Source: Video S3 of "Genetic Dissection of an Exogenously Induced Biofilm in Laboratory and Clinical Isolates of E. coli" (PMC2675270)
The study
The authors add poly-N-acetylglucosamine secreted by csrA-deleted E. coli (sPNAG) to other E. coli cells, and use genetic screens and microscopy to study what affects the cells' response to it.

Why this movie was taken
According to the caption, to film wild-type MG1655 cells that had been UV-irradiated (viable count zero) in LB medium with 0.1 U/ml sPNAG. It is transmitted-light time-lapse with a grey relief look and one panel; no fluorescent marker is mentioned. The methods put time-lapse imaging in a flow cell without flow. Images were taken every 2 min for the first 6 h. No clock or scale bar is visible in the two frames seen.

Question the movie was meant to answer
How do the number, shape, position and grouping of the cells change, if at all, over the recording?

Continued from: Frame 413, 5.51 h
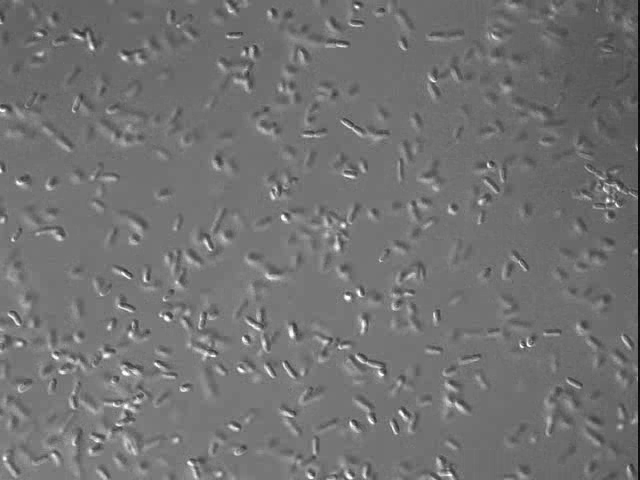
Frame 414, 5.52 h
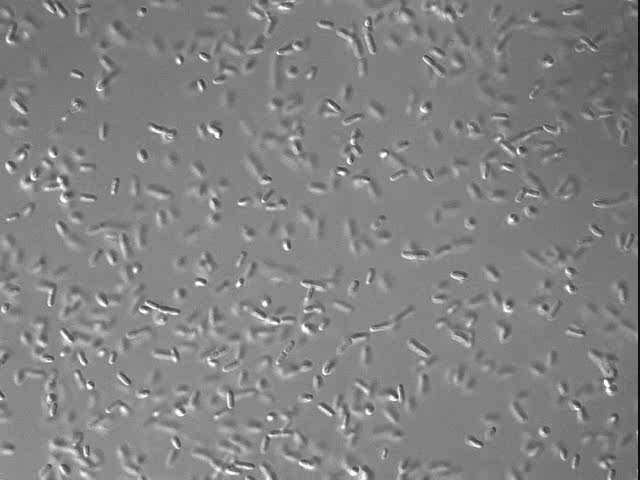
The star-like aggregate near the right-hand edge has left its place in a single exchange of cells, and only scattered rods remain there. A smaller, tighter group of a few rods lies about ten cell lengths lower along that edge. It could be a displaced remnant or an unrelated clump, since no rod matches. Like the clump above mid-field before it, this one stayed for a while and then let go or broke up, which was not seen.

The population is again mostly free rods, roughly 500, and still somewhat denser toward the lower left. What remains joined is mostly pairs and short bent chains of three or four rods, touching end to end. This arrangement suits sisters slow to separate after division better than rods stuck together after collision, though a few T-shaped contacts could be either adhesion or overlap. No division was seen, and filaments have not spread.

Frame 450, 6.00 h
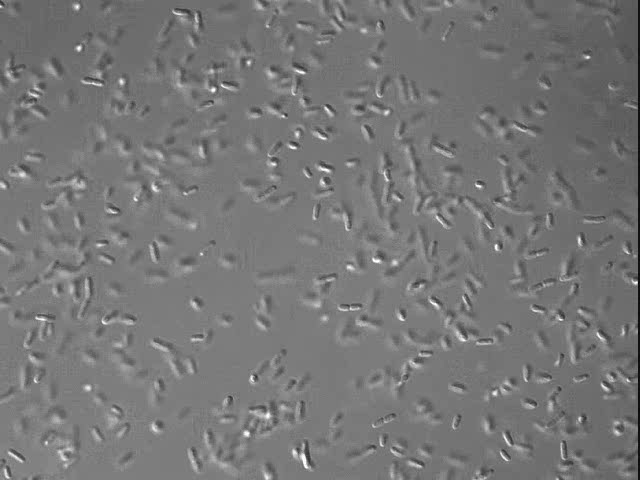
The suspension ends as mostly free rods, with aggregates that come and go. Midway a dense mass lay in the upper left, then two branched clumps near the lower edge. Two clumps with similar spacing but new outlines remained there after the next exchange, possibly the same pair, flexed or rotated, with a star-like third to their right. A branched clump was still near the third's place one exchange later. Now only a loose group of perhaps ten to fifteen rods remains near the lower edge, so those aggregates left or broke up unseen. Their crossed, open packing would suit reversible adhesion, but kin that stay together remain possible.

Roughly 480 cells are in view, eight to nine times the starting count, with little net rise since about 3.4 h. Several rods are pinched at mid-length, as in late division, and filaments have not spread. Together these favour multiplication that later slowed or was hidden by overlap. That fits poorly with lethal irradiation and well with untreated cells in plain LB, the condition the paper gives for its frame-for-frame identical Video S2, although drift-in is not excluded and no division was followed.

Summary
Live *E. coli* rods elongate, pinch and divide; an adhesive such as PNAG could also gather them without growth. This recording is frame for frame identical to the paper's Video S2, wild-type cells in LB without sPNAG, so untreated, living cells are its probable subject. About fifty mostly single rods at 0.00 h became roughly 170 at 1.34 h, 390 at 2.67 h and 470 at 3.39 h, then changed little (about 480 at 6.00 h). The rise to 2.5 h fits a doubling near one hour of labelled time, though drift-in is not excluded. Free cells were replaced wholesale between images, so none could be followed. Rods lengthened modestly around 4.2-5.1 h, some were pinched at 6.00 h, and filamentation did not spread. Loose clumps became common from about 3.5 h. One group kept nearly the same spot from about 2.6 to 5.2 h while its neighbours changed, then left or broke up.

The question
The movie answers partly. Cell number rose eight- to ninefold, mostly before 3.4 h (0.00, 1.34, 2.67, 3.39 and 6.00 h). Cells stayed rod-shaped; the share of clearly long rods rose from about 5% in the first half hour to 22% around 4.2-5.1 h, then eased to 15%. Positions changed completely between images, so free cells were not attached. Grouping increased to include transient clumps and at least one long-lasting anchored group, without gathering most cells. No division, capture or clump assembly was followed. Multiplication contradicts zero viability and supports the Video S2 identity. In Video S1, with sPNAG, most cells stay in place from image to image and clusters remain attached; here they do not, as expected without sPNAG. The movie therefore probably serves as the untreated control and says nothing about irradiated cells. The file labels could still be swapped. About 85 distinct images fill the labelled 6 h, roughly one every 4.3 min rather than the captioned 2 min, so the true pace may be about twice as fast.

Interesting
1. Rods lengthened when the count had stopped rising, not before it rose. Simple enlargement of starved cells entering LB should have come first, so division may have slowed more than elongation, or longer cells and chains may have collected in focus. I am fairly sure of the change, not the cause. Following single cells with an FtsZ or *sulA* reporter would separate these.

2. Clumps formed apparently without added PNAG, and MG1655 represses its own *pga* genes strongly through CsrA (PMC8151843). In another K-12 strain, clumping needs the adhesin Ag43 and swimming, not PNAG (PMC5056481), so Ag43 is a good guess; kin are not excluded. Deleting *flu* (Ag43) or *pga*, and mixing two fluorescent strains, would test this.

3. One aggregate kept nearly the same place for about 2.6 h, changed outline repeatedly and then left. I am fairly sure of the recurrence, less sure that it was always the same cells. Reversible surface tethering is the likely reading. Faster imaging, with non-flagellated *fliC* cells and passive beads, would show what holds it and whether free cells swim or merely diffuse.

